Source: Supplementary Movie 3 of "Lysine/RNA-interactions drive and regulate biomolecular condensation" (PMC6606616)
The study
The authors ask how the amino acid lysine contributes to the formation of biomolecular condensates. They combine sequence analysis, lysine- or arginine-rich peptides, and purified pieces of the human Alzheimer-related protein tau, mixed in solution with RNA or a crowding agent, and examine them by microscopy and NMR.

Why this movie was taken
It belongs to the basic description of tau droplets. There are no cells: the sample is purified full-length human tau (hTau40, 441 residues) with dextran as a crowding agent. The usual recipe is 50 µM protein and 10% dextran in 25 mM HEPES, pH 7.4, with 1 mM DTT, at room temperature; the exact recipe for this film is not given. The supplement's description names dextran, although the main text cites the movie in a sentence about tau with RNA. Leica DM6000B, 63x water-immersion objective; the single grey panel looks like DIC (transmitted light, relief shading, no fluorescent marker). Frame interval, duration and scale are not stated, and no clock or scale bar is visible.

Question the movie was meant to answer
How do the droplets behave over time, and what does this suggest about their material state?

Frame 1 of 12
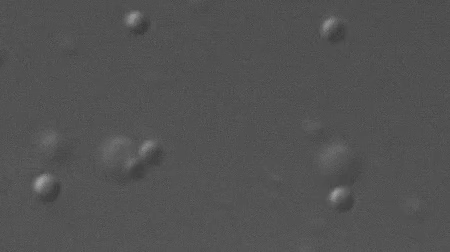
Tau has already separated from solution into a condensed, protein-rich phase, so the film starts after droplet formation. hTau40 is an intrinsically disordered chain, with an acidic N-terminal part and a lysine-rich middle and repeat region. From other work, many weak, short-lived contacts, including attraction between these oppositely charged stretches, can hold such chains together without folding. Dextran takes up volume and probably tips the balance toward condensation; if the supplement's description is right, no RNA is needed here. The denser tau phase refracts light differently from the surrounding dextran solution, which makes unlabelled droplets visible.

The test is mechanical: when droplets meet, a liquid should merge and round up under surface tension, whereas a gel or solid should stick and keep its shape.

At this moment the isolated droplets in focus are round and of similar size, as expected if surface tension shaped them, although roundness alone does not prove they are still liquid. Broader, blurred droplets lie at other depths, so droplets are spread through the liquid. Two small droplets appear to touch beside a larger, defocused one, yet each keeps its own outline. They may be in contact or merely overlapping in projection; no fusion can be claimed yet.

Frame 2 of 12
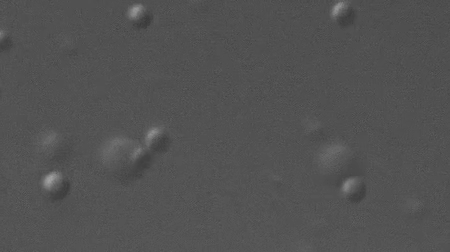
The suspended tau droplets are being carried along by the surrounding dextran solution, and none has fused. The sharp droplets all shift in roughly the same direction, though by unequal distances, and another enters at the edge. This points to gentle bulk flow with some random motion or differences in flow speed between depths, rather than attraction between droplets. The broad, blurred droplets barely move, so they probably rest on or stick to a glass surface, where flow is slowest; that is a guess.

The small pair travels with the drift while the large blurred droplet stays put. Their overlap with it is therefore most likely projection between depths. The two partners keep separate outlines and their spacing is similar or slightly wider, with no clear neck of shared tau phase. Shared flow alone could keep them together, so contact remains unproven. The droplets' material state is still untested: drifting round and unchanged is compatible with both liquid and gel.

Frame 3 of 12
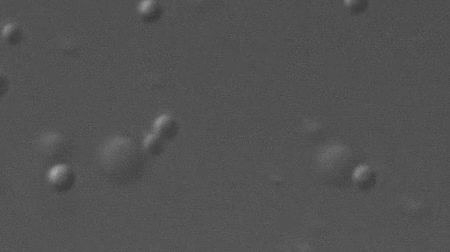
The flow has brought the outlines of the two tau droplets together, but nothing yet shows that their tau phases have joined. The gap between them, about a quarter of the smaller partner's diameter a frame ago, has almost closed, and the line through their centres has turned slightly. The relief shading runs almost unbroken from one to the other, giving a dumbbell with a shallow waist. That is what two separate spheres this close together would give, because the smaller partner is a little out of focus and its blurred edge fills the notch. The difference in focus also suggests that the two lie at slightly different depths, so their outlines may meet in projection without the droplets touching.

If a bridge of shared tau phase had opened, surface tension should pull more protein into the neck and round the pair up, so the test is whether the waist fills in.

The pair has also drifted clear of the large blurred droplet, which stays put and unchanged, supporting the view that their overlap was only projection. The other sharp droplets keep moving the same way, still round, and another enters at the edge, so bulk flow continues and probably helps bring droplets together.

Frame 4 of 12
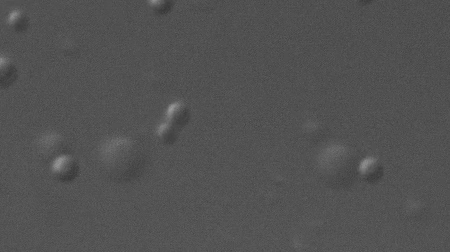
The two tau droplets travel side by side, but they have not coalesced. They move together, further than their neighbours, and the line through their centres turns a few degrees while their spacing stays about the same, with the outlines just meeting. Partners at very different depths would probably have been sheared apart by the uneven flow, so they must lie in nearly the same layer of fluid. The smaller partner is still less sharply focused than the larger, however, so a small difference in depth remains likely and contact is unproven.

The waist has not filled in, and two intact spheres explain the outline without a bridge of tau phase. Either a film of dextran solution still separates the surfaces, or the droplets touch without having opened a connection. Gel-like droplets that merely adhere would look the same, so the material state is still untested.

The other focused droplets drift on, still round. One now edges over a blurred, stationary droplet without either deforming, consistent with different depths.

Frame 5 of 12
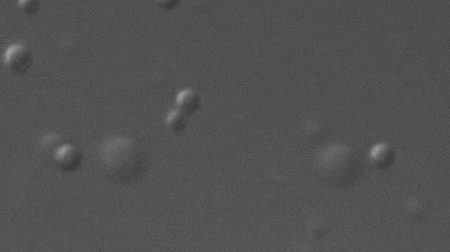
The two tau droplets have drawn slightly apart, so they are neither fused nor firmly stuck. A gap of roughly a seventh of the smaller partner's diameter now separates their outlines, the waist is sharper, and the true separation can only be equal to or larger than this projected one. A liquid bridge driven by surface tension should widen its neck, and adhering gel particles should hold their spacing; neither happens. A layer of dextran solution must therefore still lie between the two tau phases. The smaller partner remains a little less sharply focused than the larger, so the two probably still differ slightly in depth.

Most of the focused droplets moved by similar amounts, as did the pair, so shared flow could explain their travelling together. One single droplet lags behind, perhaps in slower fluid nearer the glass. It passes partly over a blurred, nearly stationary droplet, and neither visibly deforms, which again fits different depths. The focused droplets remain round, but their material state is still untested, since no contact has yet given a clear mechanical response.

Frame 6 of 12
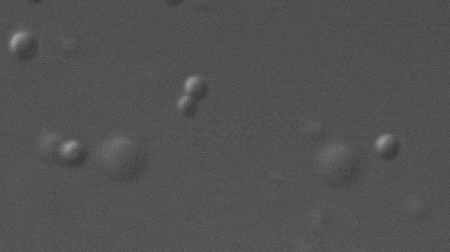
The two tau droplets have come back together, and real contact is now more likely than before, but they still have not fused. Their spacing has shrunk to about the sum of their radii, closing the gap of the previous frame. The smaller partner is now almost as sharply focused as the larger, so their depths have probably become similar as well. The pair turns slightly as it drifts, and the notch between the droplets persists, so a thin film of dextran solution may remain between them. A wide liquid bridge is absent: surface tension would have begun to fill the waist. Because the two stood apart one frame earlier, lasting gel-like adhesion does not explain why they have kept company; shared flow does.

Bulk flow still dominates. The focused droplets move in the same general direction but by unequal amounts, and the lagging one again travels least. It has moved further across the blurred droplet it was overlapping, and neither is dragged along or visibly deformed. That strengthens the case for separate depths rather than a failed fusion. The isolated droplets stay round, so their liquidity is still untested.

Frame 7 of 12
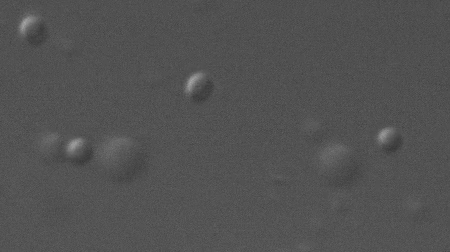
The two tau droplets have fused, the first clear mechanical sign of liquid behaviour in this film, and the merged droplet is caught before it has finished rounding. Where two outlines and a notch persisted, one droplet now drifts, about a quarter longer than wide. Its long axis lies along the line that joined the two partners, so the elongation is most likely what is left of their fusion. Its mean diameter is about 1.16 times that of the larger partner and 1.4 times that of the smaller, within a few per cent of what pooling their volumes predicts. One droplet hiding behind the other would not explain that.

Once the tau phases joined, surface tension probably pulled protein into the neck and erased the waist, which requires the weak contacts between chains to break and re-form. The notch vanished within one frame interval of the droplets coming together at similar depth, so little delay between contact and joining is needed. Rigid or strongly gelled particles would have kept the notch.

The lagging droplet has moved almost clear of the blurred one, both unchanged, consistent with overlap in projection only.

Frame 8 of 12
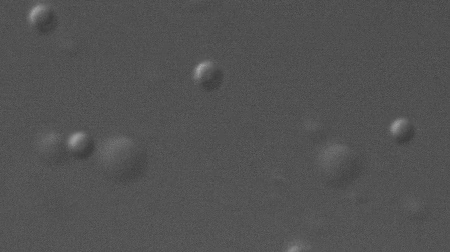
The fused tau droplet finishes rounding up, which completes the liquid-like response. In the previous frame it was about a quarter longer than wide along the old pair axis; now it is as round as droplets that never merged, while its volume is unchanged. A shape that relaxes to a circle without losing material is what surface tension drives in a liquid. Tau chains in the merged droplet probably slid past one another as their weak contacts exchanged, until the surface area was close to its minimum. There is no remaining notch or internal boundary to suggest two adhering gel particles. The final relaxation takes no more than about one frame interval, but without a time scale this shows only that the droplet can flow and does not give its viscosity.

The other focused droplets stay round and drift the same way, and another enters at the edge. The lagging droplet again moves least and now lies between two blurred, nearly stationary droplets without visible deformation or merging, consistent with its passing them at another depth.

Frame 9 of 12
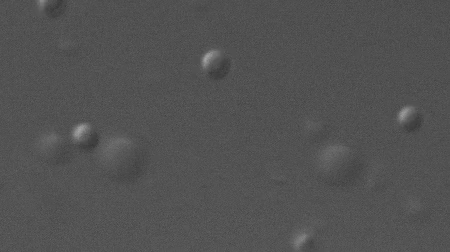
The fused tau droplet shows no further visible change: it stays round and about the same width, with no returning waist or internal boundary. That supports true pooling of the two volumes, with shape relaxation essentially complete. A rounded liquid droplet has little left to reveal until it meets another, so this interval adds stability rather than a new test of material state.

Bulk flow still carries the droplets the same way, at unequal speeds. The fused droplet and another sharp, fast droplet move by similar amounts, and so does the slightly defocused newcomer now coming into view. The lagging droplet moves less, and the strongly blurred droplets hardly move. Slower fluid toward a glass surface could explain the last two, though the surface was not imaged; the newcomer shows that being out of focus does not by itself mean being slow. The lagging droplet slides past its blurred neighbours without being deformed or captured, again consistent with separate depths.

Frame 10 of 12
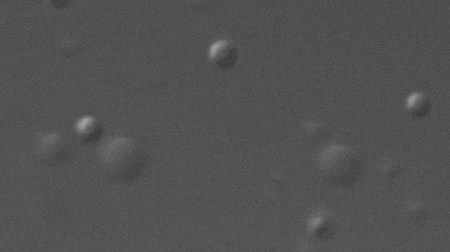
The tau droplets are still being carried by bulk flow, and no new contact or fusion occurs. The fused droplet stays round and about the same width, so it has held its merged volume without regaining a waist. That is stability after relaxation, not a new test of liquidity.

The two defocused droplets in motion now travel furthest. The newcomer, fully in view, moves further than the sharp droplets. A faint, small droplet that has passed the large stationary one also moves far, as it has done on most frames since it came into view near the edge around frame 4. Blur therefore does not mark slow fluid. These two probably lie on the opposite side of the focal plane from the stationary droplets, in faster flow away from the glass, although the depths were not measured.

The lagging droplet again moves least among the sharp ones and is clearing its two blurred neighbours, with none visibly deformed, as expected for passage at another depth.

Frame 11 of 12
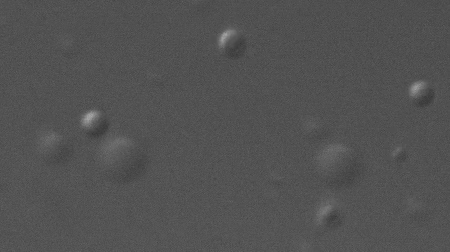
The tau droplets drift on without a new contact or fusion, and the fused droplet remains round, so its liquid state gets no further test here. The main new information comes from the faint small droplet that passed the large stationary one. It has sharpened while its neighbours keep their focus, so it has probably moved vertically toward the focal plane rather than the microscope being refocused.

That small droplet again travels furthest. It has followed a nearly straight path since it came into view around frame 4, covering about one and a half times the distance of a sharp droplet and two and a half times that of the lagging one. Thermal motion jostles small droplets more, but it would make the path wander, so faster flow at its depth probably does most of the carrying. That it stays fast while coming into focus means that sharpness is only a rough guide to depth and flow speed. The defocused newcomer now only matches the fastest of the other sharp droplets, which fits that caution.

The lagging droplet still moves least and separates further from its blurred neighbours, all undeformed.

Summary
Full-length tau, a disordered chain with oppositely charged stretches, has already condensed into protein-rich droplets when the film starts; dextran crowding probably favours this. In other work, attraction between the acidic N-terminal part and the basic middle and C-terminal parts largely drives tau condensation (PMC6643045), while surface tension keeps such droplets round. No clock is given, so times are frame numbers.

From frame 1 to frame 11, bulk flow carries the focused droplets the same general way at unequal speeds, while the large blurred droplets stay put. Two droplets of unequal size travel close together and turn slightly through frame 6, always with a notch between them. Their outlines nearly meet in frames 3 and 4, stand apart again in frame 5, and meet in frame 6, when both are at similar focus. By frame 7 they are one droplet, with the volume expected from pooling both and about a quarter longer than wide along the old pair axis. By frame 8 it is as round as unmerged droplets, and it stays so through frame 11. Other overlaps, such as the slow droplet passing a blurred one in frames 4 to 9, cause no deformation and are most likely projection between depths.

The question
The movie answers the question partly. The droplets drift, stay round, and in one case merge: notched in frame 6, a single elongated droplet in frame 7, round in frame 8, with volume conserved. This supports a liquid state in which tau chains rearrange and surface tension sets the shape, and argues against rigid or strongly gelled particles for this pair. It is a single event, spread over no more than two frame intervals; the neck was not caught growing, only the last stage of rounding. In a simple viscous liquid the fusion time is set by viscosity over interfacial tension (PMC8514506), but without time or scale neither can be estimated. The film does not test the stationary droplets, later ageing, or whether RNA-containing droplets behave alike.

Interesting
First, the pair kept company for several frames but fused only after its members met at similar depth in frame 6. The gap in frame 5 shows that they had not been joined, so the wait probably reflects the approach rather than a slow barrier at the surface. I am fairly confident about the gap, less about the depths. Optical tweezers with fast imaging would time contact and fusion separately.

Second, in the same paper's K18/RNA film, touching droplets fill their notch over several frames and stay oval for more than twenty, whereas here rounding ends within two intervals. Full-length tau with dextran may be more fluid than its repeat fragment with RNA, but frame intervals are unstated, the sizes differ, and those droplets do not drift and may be held by glass; confidence is low. Timed fusions of equal-sized suspended droplets would decide.

Third, the large blurred droplets hardly moved and showed no visible growth. They may be settled on or stuck to glass, possibly after earlier fusions. Immobility is clear; attachment is a guess. Z-stacks on coated and uncoated glass would test it.

Fourth, a small droplet travelled furthest along a nearly straight path from about frame 4 to frame 11, so faster flow at its depth is more likely than thermal motion. Three-dimensional tracking with and without flow would confirm this.

